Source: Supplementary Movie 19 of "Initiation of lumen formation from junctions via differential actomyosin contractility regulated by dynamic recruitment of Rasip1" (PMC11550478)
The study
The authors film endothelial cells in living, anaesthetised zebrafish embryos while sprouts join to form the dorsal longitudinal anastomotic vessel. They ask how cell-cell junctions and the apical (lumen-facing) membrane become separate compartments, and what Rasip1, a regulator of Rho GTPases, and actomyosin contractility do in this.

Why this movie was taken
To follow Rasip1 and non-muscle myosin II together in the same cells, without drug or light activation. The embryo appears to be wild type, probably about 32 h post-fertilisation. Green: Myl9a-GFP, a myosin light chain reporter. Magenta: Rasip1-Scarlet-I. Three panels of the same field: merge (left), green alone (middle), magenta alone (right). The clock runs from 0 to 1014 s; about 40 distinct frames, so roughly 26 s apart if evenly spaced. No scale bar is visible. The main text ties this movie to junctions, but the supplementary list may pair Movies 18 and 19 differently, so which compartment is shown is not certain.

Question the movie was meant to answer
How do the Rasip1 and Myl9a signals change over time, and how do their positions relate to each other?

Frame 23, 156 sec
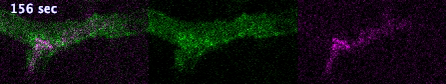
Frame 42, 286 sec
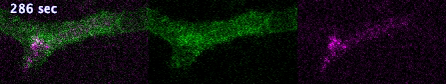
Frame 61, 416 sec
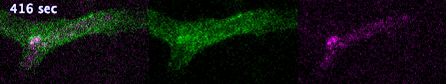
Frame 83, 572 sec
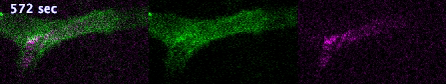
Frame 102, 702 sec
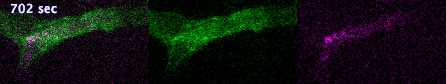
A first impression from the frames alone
A short-lived Rasip1 loop breaks on its arm side, and shared Myl9a enrichment peaks only afterwards. Seen: Rasip1 clusters link into an arc at 312 s, form a nearly closed loop with a dim centre at 338–364 s, open by 390 s and leave a dorsal cluster by 416 s. Myl9a at this cluster is strongest near 468 s, about 100 s after the clearest loop. The arm-side lobe dims where it stands. Inference: if myosin had closed the loop like a purse string, Myl9a should rise on the whole rim before or during closure and the lobe should move inward. The order seen instead suggests that Rasip1 is lost from one side of a contact or failed apical pocket and myosin then gathers on what remains. Only one event is seen, and a tilting membrane could mimic it.

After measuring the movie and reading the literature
Brief Rasip1 loop, no clear myosin delay
In one forming zebrafish vessel, patches of the protein Rasip1 briefly outlined a small open-sided loop and one side then faded, but the motor protein myosin was already gathered there beforehand, so this single event does not show the claimed order of "loop breaks first, myosin comes later".

What cannot be tested comes first: this movie has no junction or lumen marker and no depth, and it holds one loop. Whether the loop is a real contact edge, and why it breaks, stays open.

As endothelial sprouts join, Rasip1 marks the future lumen surface and restrains myosin. The first reader saw Rasip1 at the stalk-arm corner form a loop, break on its arm side, and only then be joined by myosin.

The loop is there but slight. Of 40 distinct images 26 s apart, one, at 364 s, is near-closed: it scores 30.2, against 20.4 for the next best and a noise maximum of 13.1. But 14 of 40 images pass that noise limit, and relative to rim brightness a small ring at 468 s is just as strong. Sector means show a C-shape open to the lower right.

The arm-side loss is real in this one lobe: Rasip1 falls from 100 at 260 s to 34 at 468 s without moving inward. The fall begins before the loop is clearest.

The myosin delay is not shown. Dorsal Myl9a relative to its surroundings is already 1.98 at 208 s and 1.87 at 312 s, against 1.62 at 364 s and 1.68-1.84 afterwards; its highest tracked value is at 884 s. Rasip1 and Myl9a show no consistent lag. Against this, one of three ways of placing the spot shows Myl9a rising after 390 s, and the fixed spot peaks at 442 s within that period. A modest late increase is possible; a first appearance after the break is not. A purse string is not supported either, as Myl9a is not raised around the whole rim.

The best-supported reading is ordinary: short-lived Rasip1 clusters turning over at a contact or apical domain that is being remodelled, with myosin already in the dorsal one. The stalk and its Rasip1 band widen around then, but total Rasip1 area does not, so opening is only suggested. Movie 15 shows a similar outline, with VE-cadherin, that opens. None of five other movies shows the full sequence; Movie 18 was searched for rings but not tested for lag. A tilting membrane in a flattened stack remains possible.

The paper uses this movie in Fig. 6J and reports the shared cluster, its rapid turnover and its loss; its panels skip 338-364 s. A companion paper maps pulsed, local Myl9a along junctional rings. What is left as new is one brief, unreported shape within a reported behaviour.

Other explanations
1) Tilting membrane or changing projection: about 20%. For: stacks are flattened by maximum or sum projection; the vessel changes shape and slides. Against: drift only 0.1 px between 338 and 390 s and the dorsal rim keeps its brightness. Deciding test (z-stack) cannot be run.
2) First reader's reading, Rasip1 lost from one side of a failed pocket, then myosin gathers on the remnant: about 8%. For: arm-side loss is real; narrow-window spot rises after the loop; fixed-spot raw maximum of that period at 442 s. Against: similar Myl9a at 208 and 312 s by the other two spots, highest at 884 s, no lag; pocket failure is not seen.
3) Purse-string closure: about 4%. Against: Myl9a is not raised all round the rim at 338-364 s (SW 41-60, SE 62-65, NW 145-148); the lobe does not move inward.
4) Pure noise: about 5%. Against: 30.2 versus null maximum 13.1. For: 14 of 40 images pass that null, and the relative contrast is not unique.

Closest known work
Nearest: PMC11550478 (source; opened). Same: this movie, the shared cluster, rapid turnover. Left as new: only a one-image loop and its arm-side fading, 1 event.
PMC11564304 (opened in part; same group, Angiogenesis 2024): luminal pockets oscillate in size, and unrolled Myl9a maps show brief local pulses with constrictions on junctional rings. Same: wild-type DLAV, sector-wise myosin pulses. Differs: the part read uses actin or ZO-1, not Rasip1 on the same ring.
PMC8380458 (opened in part): in rasip1 mutants anastomotic rings collapse and pockets are transient. Differs: mutants, VE-cadherin, no myosin timing in what I read.
PMC4733052 (search opening only): HEG1 binds Rasip1 and is needed for its localisation at forming junctions.

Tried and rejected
Needed and not possible: z-stack for tilt, junction or lumen marker, lag over many loops (only 1 loop). Possible but not run: Rasip1-Myl9a lag and a ring null in Movie 18.
Run: ring search with noise null (lenient, 14 of 40 images pass; relative contrast not unique); dorsal Myl9a three ways (two show no new late enrichment in size, one shows a modest late rise); lag correlation (flat, but over the whole movie, and it was not tested with an injected lag); drift (fine from 338 to 442 s, about 2.5 px by 468-494 s, larger later); the 884 s hotspot of Fig. 6J is recovered as the highest tracked Myl9a value, so the Myl9a measure can find a case that is visible. Spatial scale only estimated.

